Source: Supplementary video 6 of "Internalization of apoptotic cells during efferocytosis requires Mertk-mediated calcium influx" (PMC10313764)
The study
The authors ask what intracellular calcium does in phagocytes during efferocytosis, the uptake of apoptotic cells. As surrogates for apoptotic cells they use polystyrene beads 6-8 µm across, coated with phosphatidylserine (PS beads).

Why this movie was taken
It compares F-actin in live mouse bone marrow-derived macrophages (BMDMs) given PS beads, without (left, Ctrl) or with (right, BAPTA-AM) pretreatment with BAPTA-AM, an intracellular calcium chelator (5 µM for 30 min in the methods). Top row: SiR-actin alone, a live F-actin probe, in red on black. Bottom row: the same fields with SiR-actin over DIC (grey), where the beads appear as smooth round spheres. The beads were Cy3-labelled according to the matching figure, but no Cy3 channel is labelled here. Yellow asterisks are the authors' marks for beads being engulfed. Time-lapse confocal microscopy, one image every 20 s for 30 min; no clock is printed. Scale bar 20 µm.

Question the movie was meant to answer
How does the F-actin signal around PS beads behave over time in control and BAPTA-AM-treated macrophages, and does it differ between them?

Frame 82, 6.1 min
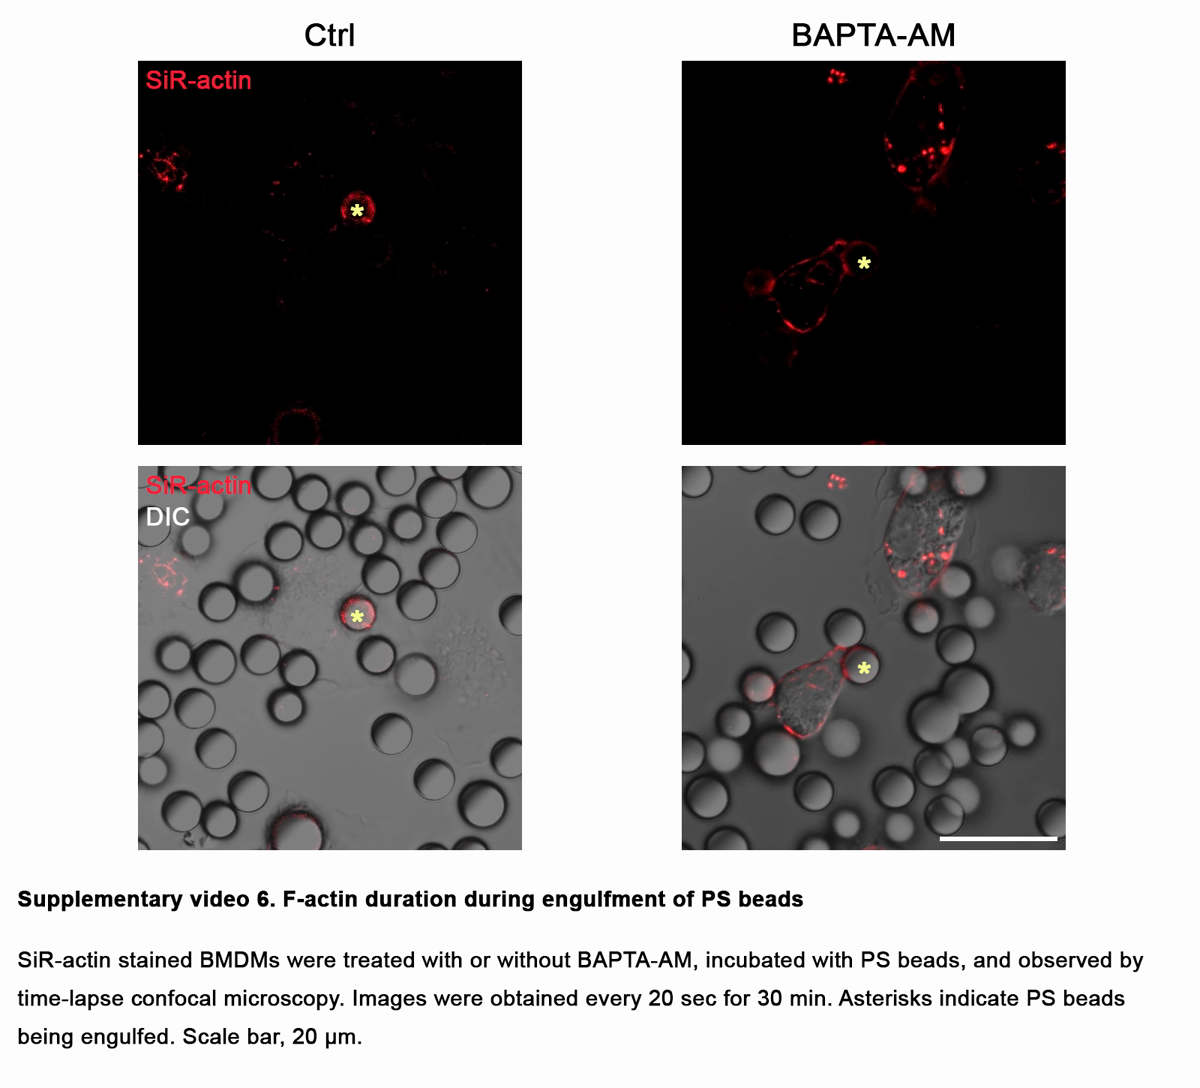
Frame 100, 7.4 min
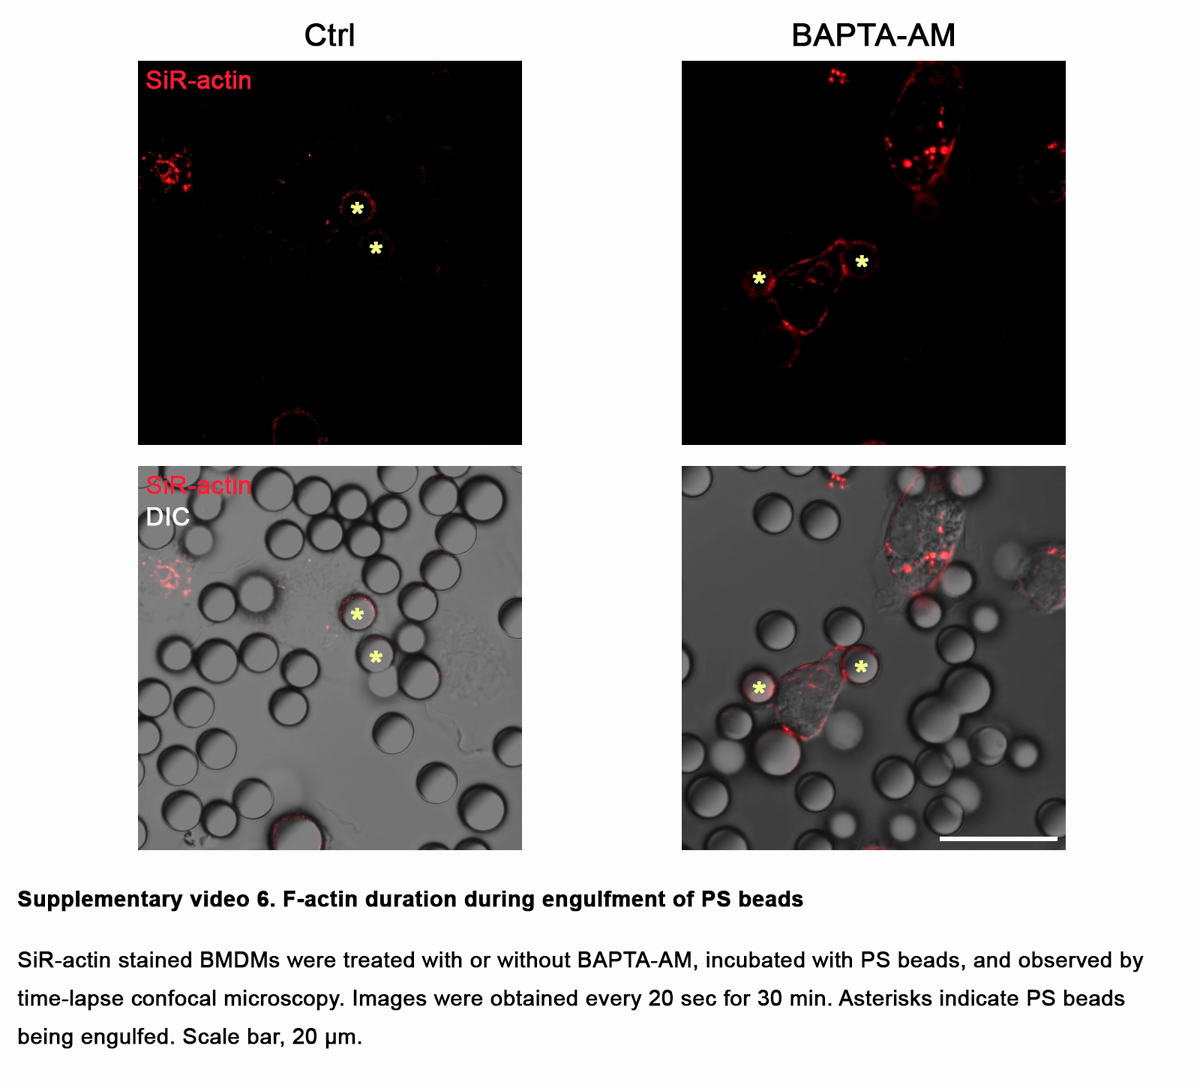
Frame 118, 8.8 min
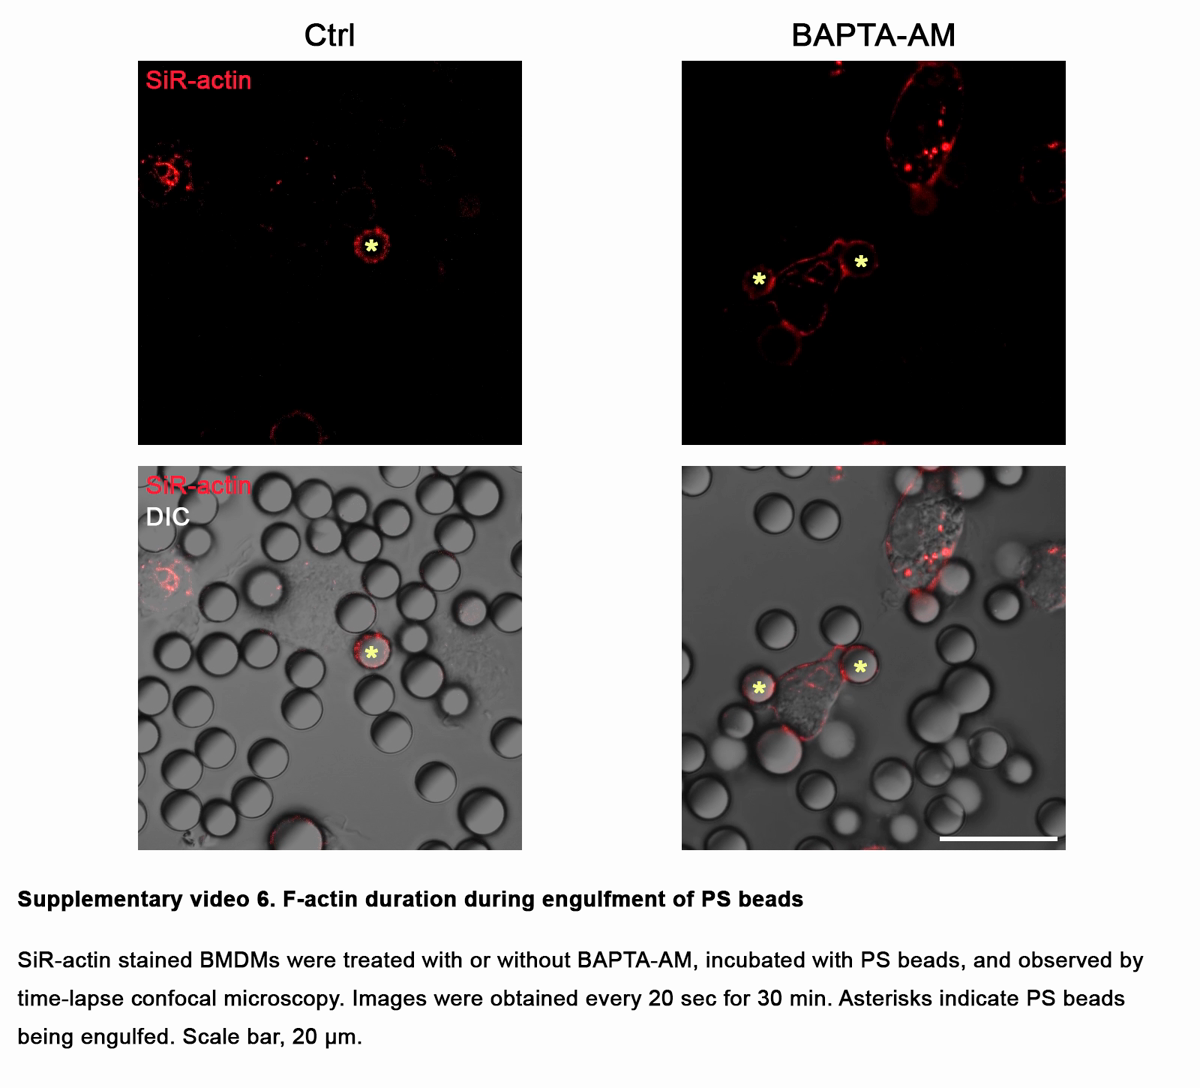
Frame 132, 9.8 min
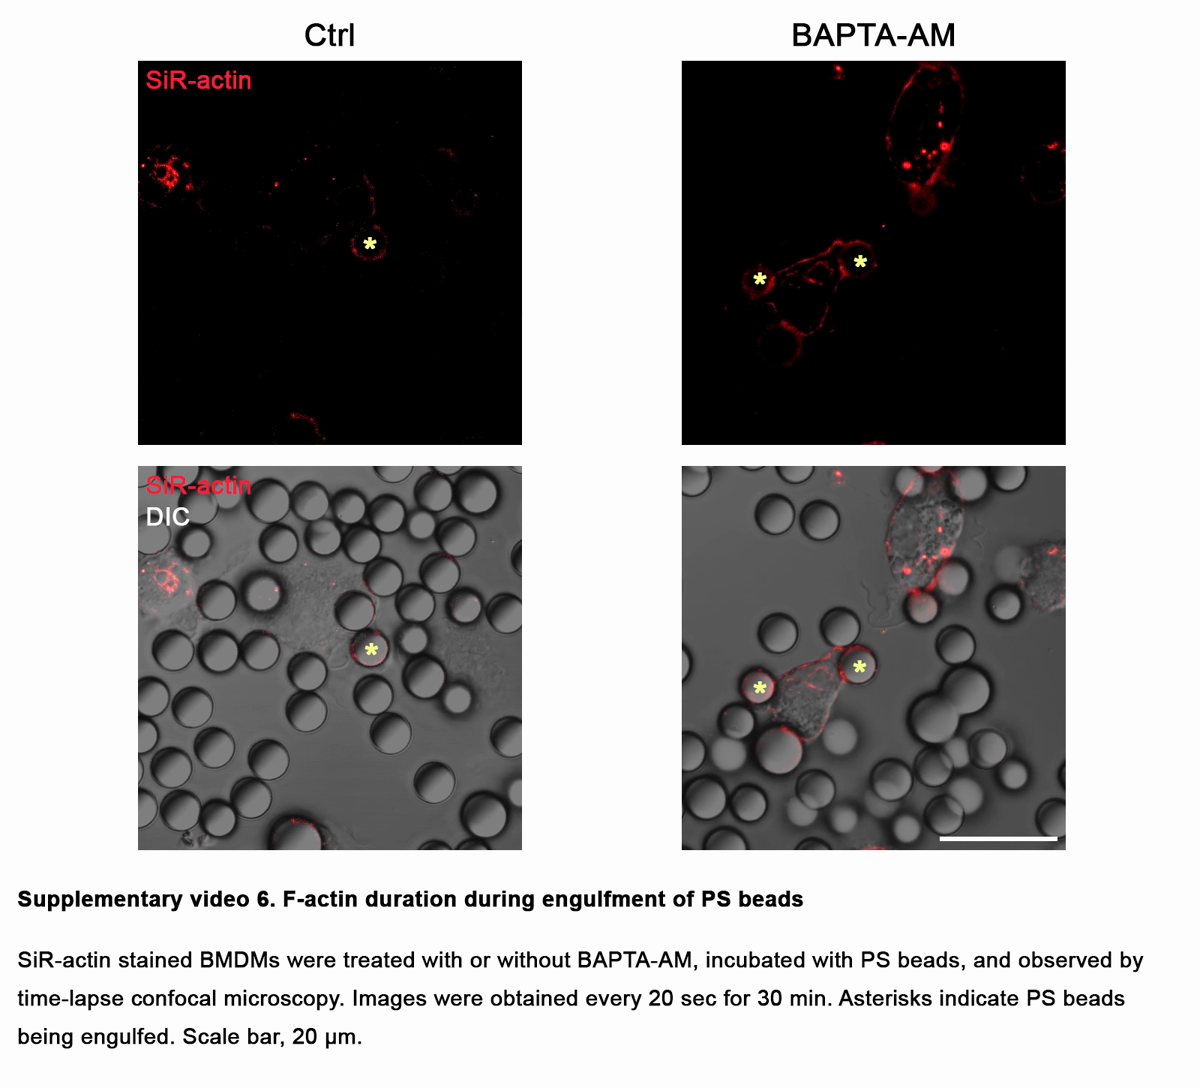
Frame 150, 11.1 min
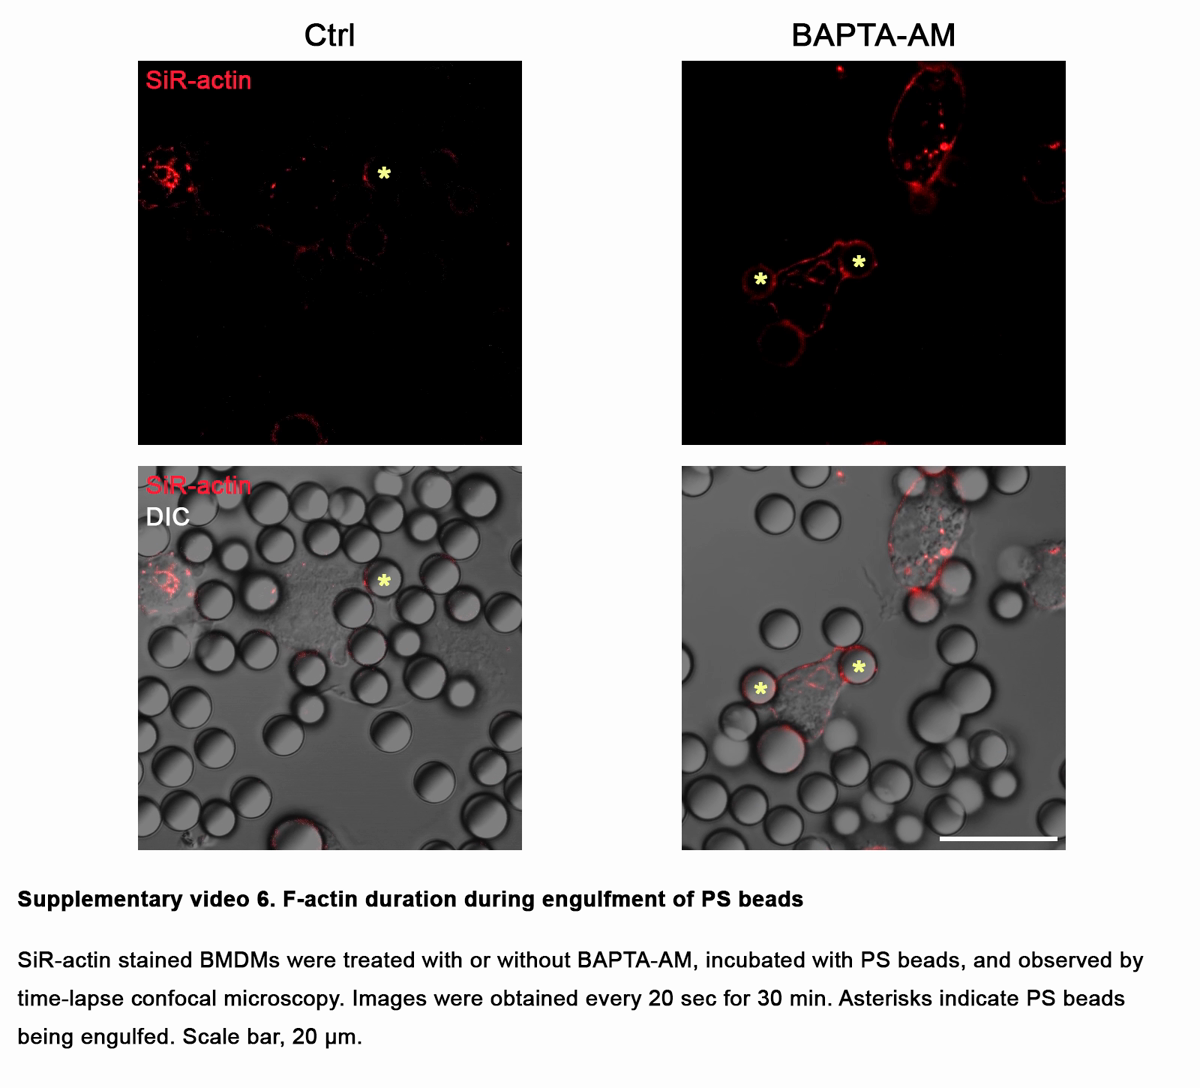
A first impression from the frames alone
Control cup actin lasts longer as the recording proceeds. Seen: the first four control cups have bright phases of about 1.4-2.4 min. The second wave on bead two lasts many minutes, the bead marked at 21.5 min is still crowned with actin at 30 min, and the neighbouring cell's cup grows for over 7 min. Overall SiR signal in both fields also looks stronger late. Established: SiR-actin is based on a jasplakinolide derivative, and this class of ligand can stabilise filaments. Inference: either the probe gradually slows disassembly, or a macrophage that has taken several beads runs short of membrane or actin regulators and its later cups slow. Either would move controls toward the BAPTA-like phenotype. The neighbouring cell's cup being slow on its first marked bead leans toward a time or probe effect, but one cell cannot decide.

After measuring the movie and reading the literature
Late bead actin mostly follows marked engulfment
In one movie of untreated macrophages, much of the long-lived late actin (4 of 8 marked beads) built up on beads that the authors' companion movie had already scored as swallowed, so it cannot by itself show that swallowing slows with time, although a slowing is not ruled out.

Untested first: no image here proves that a bead is sealed inside a cell, no actin movie lacks the SiR-actin probe, and the cause of the late actin was not tested. All actin counts come from one control field.

The first reader saw control cup actin last longer as the movie ran. In part, yes. Four early bursts last 1.3, 1.3, 2.0 and 2.3 minutes at half maximum, an ordered rise, but n=4. Two of these four beads, B and C, later brighten again; A and D, in the same macrophage, do not. Three of eight marked beads (F, G, H) are still near their brightest when the recording stops, so their lifetimes are unknown.

Video 4 shows the same field in membrane dye and bead fluorescence. There the authors stop marking B at 13.3 minutes, C at 15.3, G at 22.2 and F at 9.2. Of five late or second signals, four lie mostly after those times: 83% of ring actin for B, 82% for C, 88% for G, and a late climb for F. H has no mark and stays one-sided, so it may be a slow cup. G's actin starts 0.7 minutes before its mark ends. For C, F and G the authors' marks in the two movies disagree. Some late patches face neighbouring beads or cells and may be contact actin. Rising signals on beads already scored as swallowed do not measure slow disassembly.

A real slowing is not excluded. Engulfment times in video 4 show no trend (rho -0.05, n=12), but those in video 7's control lengthen: rho 0.79, p=0.001, n=13, falling to 0.63, p=0.052, n=10 without truncated events. The central cell's five beads lean the same way without significance. Bead load and elapsed time cannot be separated.

The probe also stays open. The methods give 5 uM SiR-actin with verapamil, SiR-actin is reported to disturb actin, and total signal rises about 12-fold. Dark beads beside bright ones, a ring that rises and fades at 16-24 minutes, and a plateau in the left cell speak against a uniform probe effect.

The paper plots pooled durations without time or order. The nearest paper opened describes actin flashes on Cryptococcus phagosomes and cites such flashing on latex beads, though latex flashes were very rare in its own tests. What remains is a modest caution: 'F-actin duration' may mix cup bursts with later phagosome or contact actin. BAPTA rings still persist from early on to 30 minutes. Settling it needs 3D closure imaging, a second actin reporter and longer recordings.

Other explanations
1. The macrophage, or the preparation, slows with time or bead load (about 0.3, may coexist). For: A-D order (n=4), video 7 control (rho 0.63-0.79), central-cell engulfment times (n=5, not significant). Against: video 4 over all cells, rho -0.05, n=12; H is a first marked bead in its cell. Cells were not separated in video 7.
2. SiR-actin slows disassembly (about 0.15 as main cause; a contribution cannot be excluded). For: 5 uM SiR-actin with 10 uM verapamil in the methods; published effects on actin; signal rises about 12-fold and 4-fold. Against: A and D stay nearly dark beside bright B and C in the same cell; E rises and falls at 16-24 min; the left cell's staining plateaus after about 8 min. The deciding test (dose series, other reporter) cannot be run here.
3. Contact actin between crowded beads or neighbouring macrophages (about 0.25 of the signal, overlaps with the claim): constant angular patches.
4. Threshold clipping with brighter staining: affects fixed-threshold times, not half-maximum times or the A-D order.
5. Bead size and cell identity (E, F, H): not separable.

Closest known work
PMC2920849 (opened, passages), nearest: actin repeatedly assembles on closed Cryptococcus phagosomes in macrophages. It cites Yam and Theriot (Listeria) and Liebl and Griffiths for actin flashing on latex-bead phagosomes, related there to phagosome burden. Same: actin returning to a phagosome. Differs: pathogen, hours, transient flashes, actin-GFP or Lifeact; flashes on latex beads were extremely rare in their own hands. Left as new: a rise within minutes on PS beads, lasting over 8 min on some phagosomes and not on sisters, and overlapping an F-actin duration measurement. Liebl and Griffiths itself was not found or read.
PMC12684325 (opened, passages): SiR-actin alters actin dynamics, aggregates and blebbing in HeLa; not phagocytosis.
PMC13111440 (opened, passages): macrophages become refractory after a meal, Fc and complement receptors, hours; no cup actin.
PMC10313764 (opened): source.
PMC7744523 (listing only): actin loss needed for lysosome fusion.

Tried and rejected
Repeated or spliced frames: held images only. Uniform gain rise as sole cause: left cell plateaus, background near 0. BAPTA focus dip near 12-13.5 min explains gaps there only. Video 7 W-7 and ML-7 trends (rho -1) and video 4 BAPTA (rho -0.46, p=0.35, n=6) are dominated by cut-off at 30 min and not used. My first claim that engulfment does not slow was too wide: video 7 speaks against it and it is withdrawn. Radius fits for bead F were unstable; only its position was used.

